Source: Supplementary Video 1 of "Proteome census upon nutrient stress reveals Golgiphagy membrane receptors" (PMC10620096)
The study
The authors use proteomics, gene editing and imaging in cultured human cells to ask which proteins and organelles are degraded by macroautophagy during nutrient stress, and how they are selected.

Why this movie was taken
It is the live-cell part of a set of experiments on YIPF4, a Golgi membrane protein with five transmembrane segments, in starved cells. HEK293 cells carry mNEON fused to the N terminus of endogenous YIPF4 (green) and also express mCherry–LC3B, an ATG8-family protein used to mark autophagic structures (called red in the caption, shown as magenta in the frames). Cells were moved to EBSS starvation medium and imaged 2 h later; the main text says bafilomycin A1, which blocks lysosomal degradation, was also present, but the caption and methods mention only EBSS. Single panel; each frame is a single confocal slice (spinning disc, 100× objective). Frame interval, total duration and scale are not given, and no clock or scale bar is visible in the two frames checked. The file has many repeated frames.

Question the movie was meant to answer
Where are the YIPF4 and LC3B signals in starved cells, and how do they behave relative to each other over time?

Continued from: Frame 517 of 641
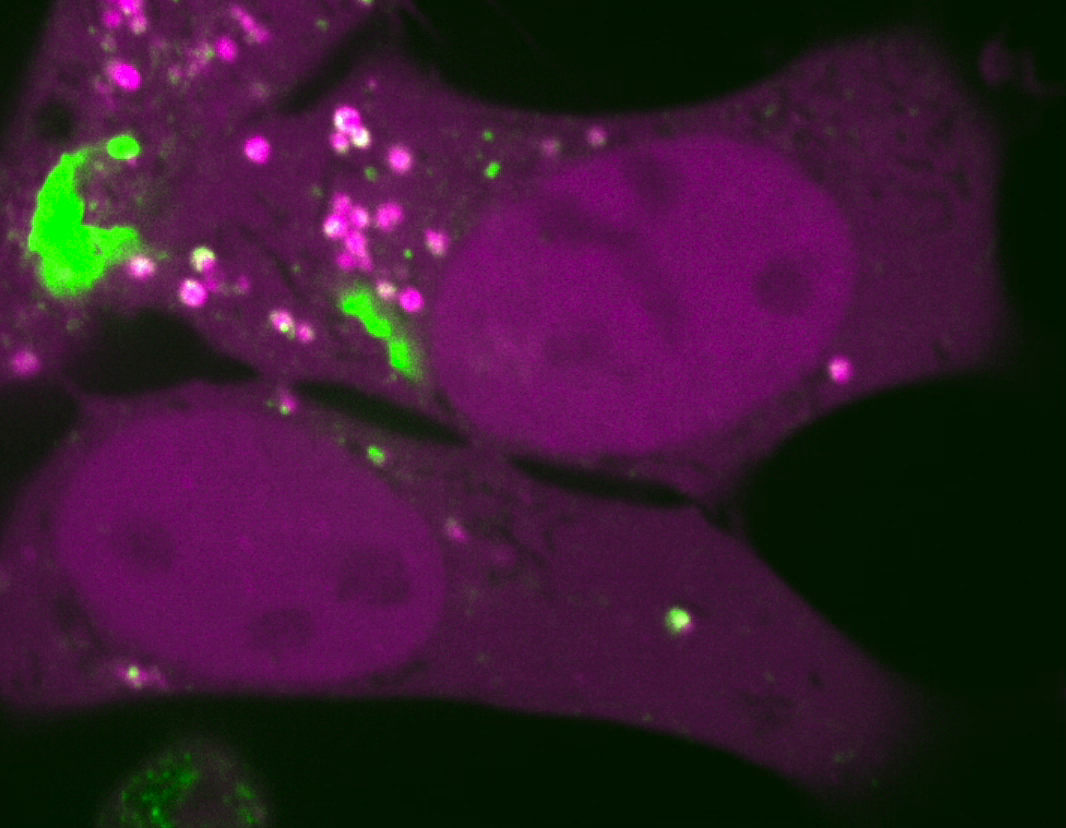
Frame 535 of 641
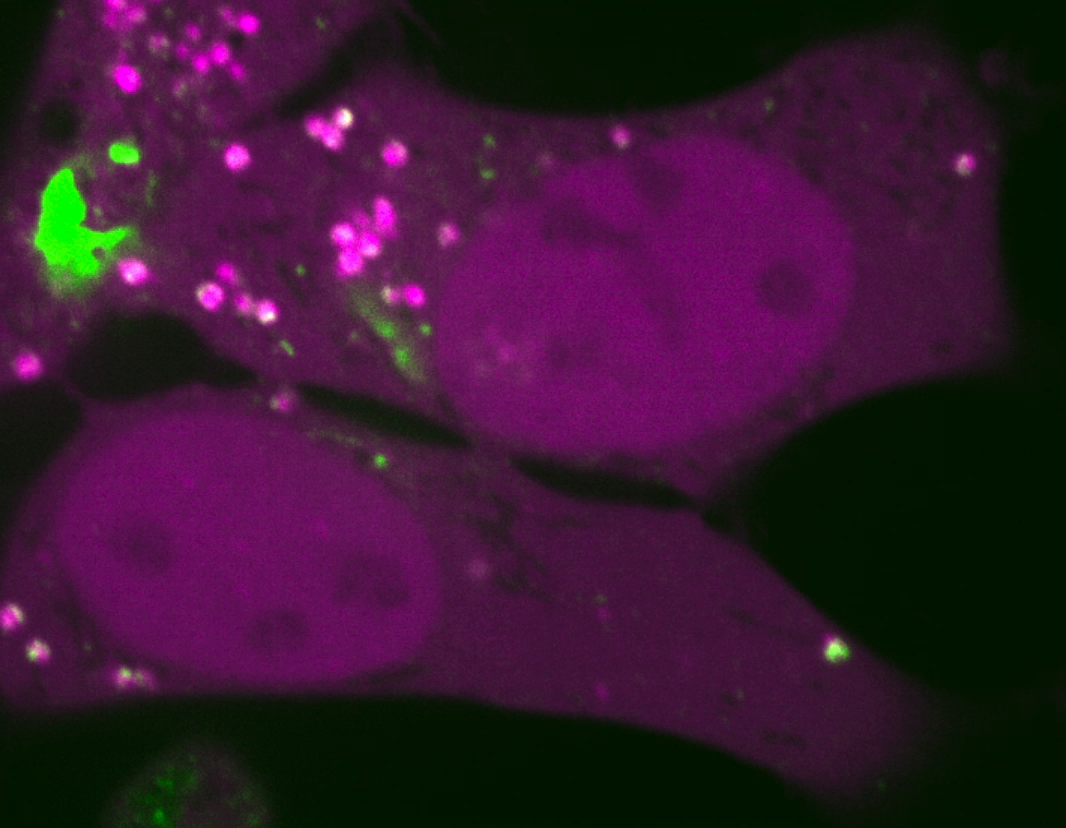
Autophagic bodies change neighbours in one step, probably replaying the sequence's second jump, and some keep YIPF4 while it falls elsewhere. The lower cell's body again reaches the cell edge with both markers paired, and the cluster above the main group keeps one YIPF4-rich member as it shifts.

Midway between the Golgi mass and the elongated piece, the body with a compact YIPF4 spot is no longer recognisable. A similar pair now lies closer to the Golgi mass with YIPF4 in the other member, while a short YIPF4 rod without LC3B lies near the old position. The spot may have been a docked carrier that separated, or the rod may be an unrelated carrier entering the plane, so that body is poor evidence for enclosed cargo.

The elongated piece and lower Golgi mass fade into haze, suggesting membrane leaving focus, while thin YIPF4 strands, probably Golgi-derived tubules, appear beside the Golgi mass and lower nucleus without obvious LC3B. The neighbouring rounded cell dims too, so bleaching may contribute.

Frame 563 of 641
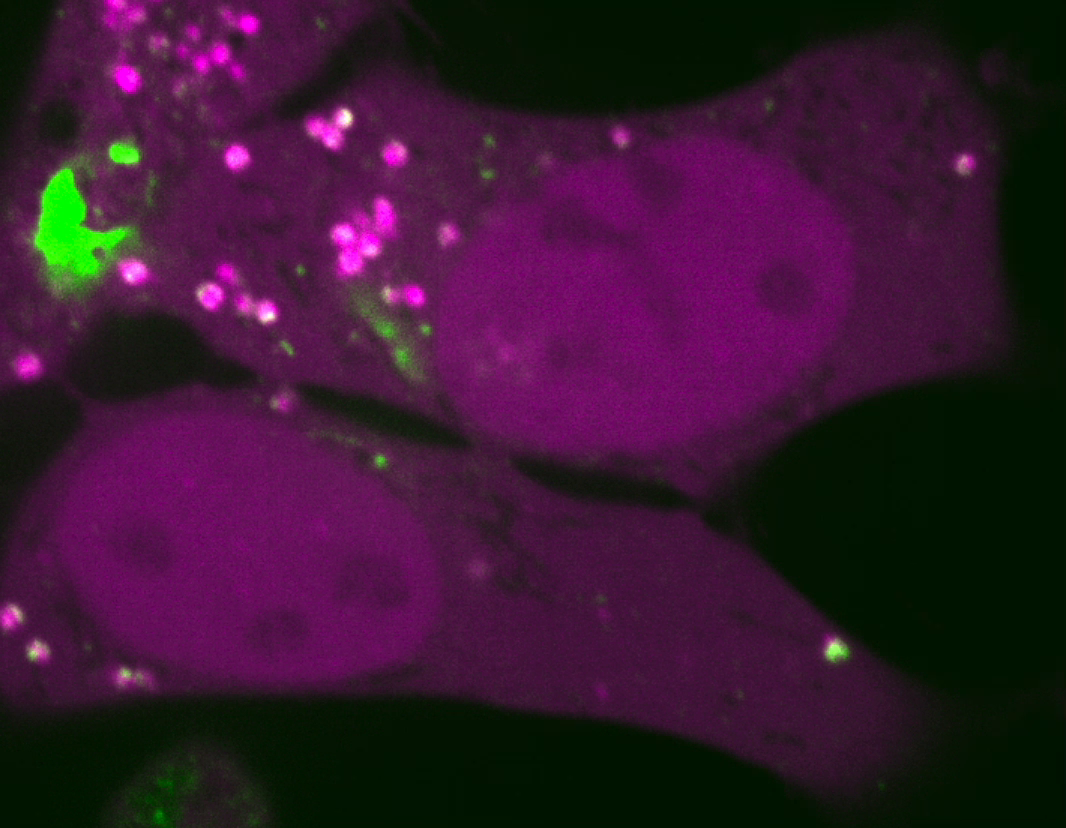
The cells show no new behaviour: every autophagic body, the Golgi mass and the thin YIPF4 strands keep their places and signal, so this is one recorded moment held on screen. The lower cell's body staying at the cell edge is therefore no evidence that it has docked there.

The held moment does raise the question of whether cargo differs between cells. In the lower cell, the bright LC3B bodies at the far side of the nucleus and at the cell edge nearly all carry YIPF4, although no large Golgi mass lies in this plane. The crowded bodies above the Golgi mass look mostly LC3B. Their LC3B is often saturated, however, which darkens weak YIPF4 in this display, so the contrast may be exaggerated. A partial cell border separates that crowd from the upper cell, so which cell owns the Golgi mass is uncertain. Different capture or lysosomal acidification could also contribute, but one slice samples few bodies.

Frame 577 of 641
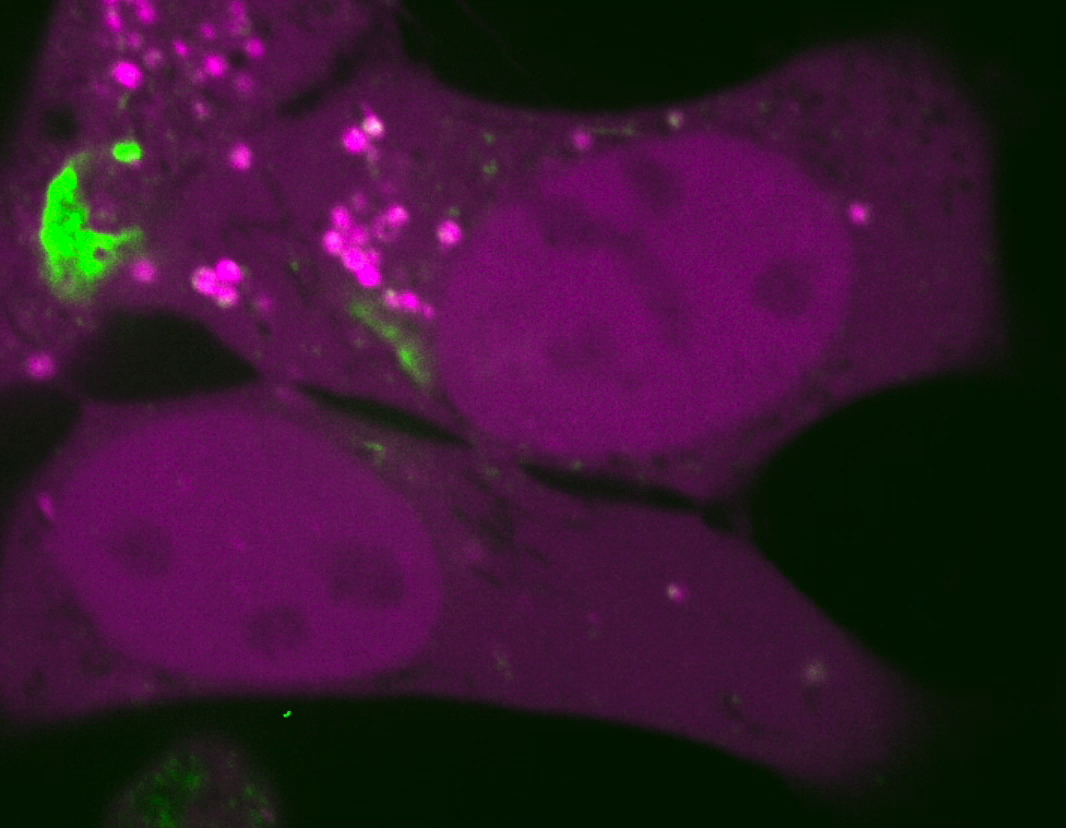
Autophagic bodies crowd together again without clearly merging, replaying the sequence's last jump, after which one moment is held. The bodies beneath the Golgi mass form the tight trio. The larger group beside the upper nucleus instead spreads into a longer chain, so clustering is not uniform, and the chain holds more bodies, probably some that entered the plane.

One LC3B signal in that chain surrounds a darker centre without obvious YIPF4. This could be LC3B on an autophagosome membrane enclosing other cargo, but several small bodies around a gap would look similar.

In the lower cell, the bodies beyond the nucleus are lost from view, the edge signal becomes faint, and a body farther from the edge shows overlapping YIPF4 and LC3B. An elongated LC3B structure near the nucleus has little YIPF4, so not all LC3B structures in this cell carry it, and any contrast with its neighbours depends on which bodies one slice catches.

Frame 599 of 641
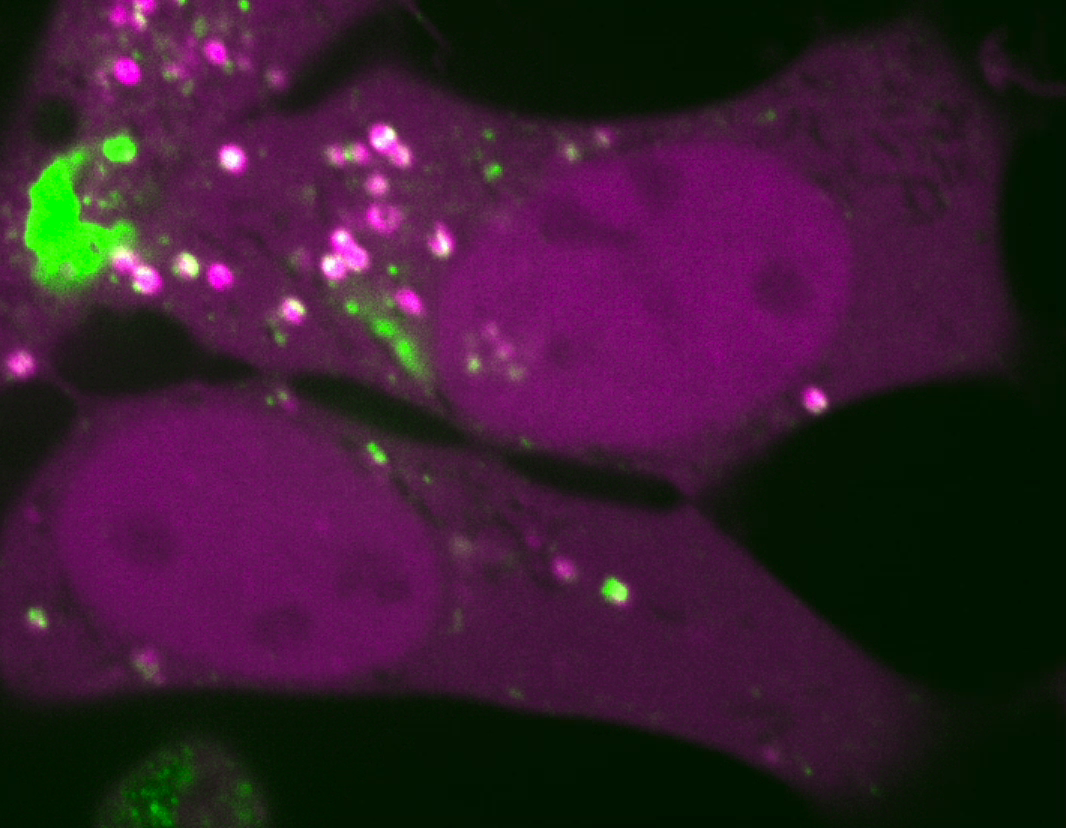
The cells are not reloading their autophagic bodies with YIPF4. The bodies, Golgi mass and neighbouring rounded cell regain signal in one step and then hold still, so the recording has restarted and adds no new event.

The opening state argues against a simple cargo difference between cells. Many YIPF4 puncta lie among the LC3B bodies crowded above the Golgi mass, and a few bodies there carry both markers. Cargo also varies within one cell: the lower cell's YIPF4-rich body sits beside one that is mostly LC3B.

The isolated body near the Golgi mass has a compact YIPF4-rich centre within a larger LC3B signal, the layout expected if an autophagosome or autolysosome encloses Golgi-derived membrane. LC3B fills this body up to saturation, so no separate LC3B rim is resolved. Nearby bodies carry YIPF4 as a cap to one side, which could also be a docked carrier. Of these, the isolated body is the better candidate for enclosed cargo, though one slice near the resolution limit cannot prove it.

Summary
Starvation makes these cells build LC3B-marked autophagosomes, and many LC3B bodies already carry Golgi-derived YIPF4 when the recording opens, 2 h into EBSS. Most YIPF4 remains in a Golgi-like mass. LC3B cannot be read where YIPF4 saturates, but along dimmer Golgi-like membrane it only matches the cytosol. No real times are available. The file holds four moments, shown in five passes before the opening returns: an opening (frames 1, 361, 599), a first jump (391, 505), a second (421, 535) and a last (205, 445). The passes are not independent events, and nothing is seen between the moments.

Across the jumps, the bodies regroup and some become tightly packed without clear merging. What is probably one YIPF4-rich body in the lower cell shifts from mid-cytoplasm toward the cell edge with both markers paired. By the last moment, YIPF4 is dimmer in many bodies and in the Golgi mass, and the neighbouring rounded cell has lost more than half, while diffuse nuclear LC3B falls by less than a tenth. Bleaching and focus drift probably explain much of this; acid quenching or turnover may add to it. The apparent recoveries of YIPF4 are restarts.

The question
The movie answers partly. It shows clearly where the signals are: YIPF4 lies mainly in Golgi-like membrane, in puncta without obvious LC3B, and in many discrete LC3B bodies, as a core, cap or patch (frames 1, 599, 391). In other work, the YIPF3–YIPF4 complex acts as a Golgiphagy receptor, and about 60% of YIPF4 puncta in starved, bafilomycin-treated mouse fibroblasts carry LC3 (PMC11250848), so capture is a plausible reading here. Behaviour is less clear. The lower cell's body keeps both markers as it shifts (frames 1, 391, 421), which favours stable association, but this is one probable example. No body is seen forming or taking up YIPF4. A single slice cannot separate enclosed from docked membrane, and the fading does not establish degradation, especially since bafilomycin use is uncertain.

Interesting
1. Neighbouring bodies differ in YIPF4 from the opening (frames 1, 599). The difference is clear in this slice, though very bright LC3B darkens weak YIPF4 in this display and may exaggerate it. Uneven capture or different lysosomal stages are possible. Volumetric imaging with LAMP1 and an acidity reporter, with and without bafilomycin, could separate them.

2. The isolated body near the Golgi mass opens with a YIPF4-rich centre within a larger LC3B signal, is mostly LC3B after one jump (391), then regains some YIPF4 after the next (421), while the rounded cell keeps dimming. If it is one body, rotation or a shift through the slice fits this return better than steady acid quenching or degradation; confidence is moderate, because bodies may have exchanged. Fast z-stacks with a pH-resistant tag on YIPF4, plus bafilomycin, would test it.

3. Thin YIPF4 strands and puncta lack clear LC3B (frames 1, 205, 535). They are probably Golgi-derived carriers, and might be precursors of captured cargo or ordinary traffic; confidence in either role is low. Golgi and endosome markers, correlative electron microscopy, and cells unable to lipidate LC3 could distinguish these.

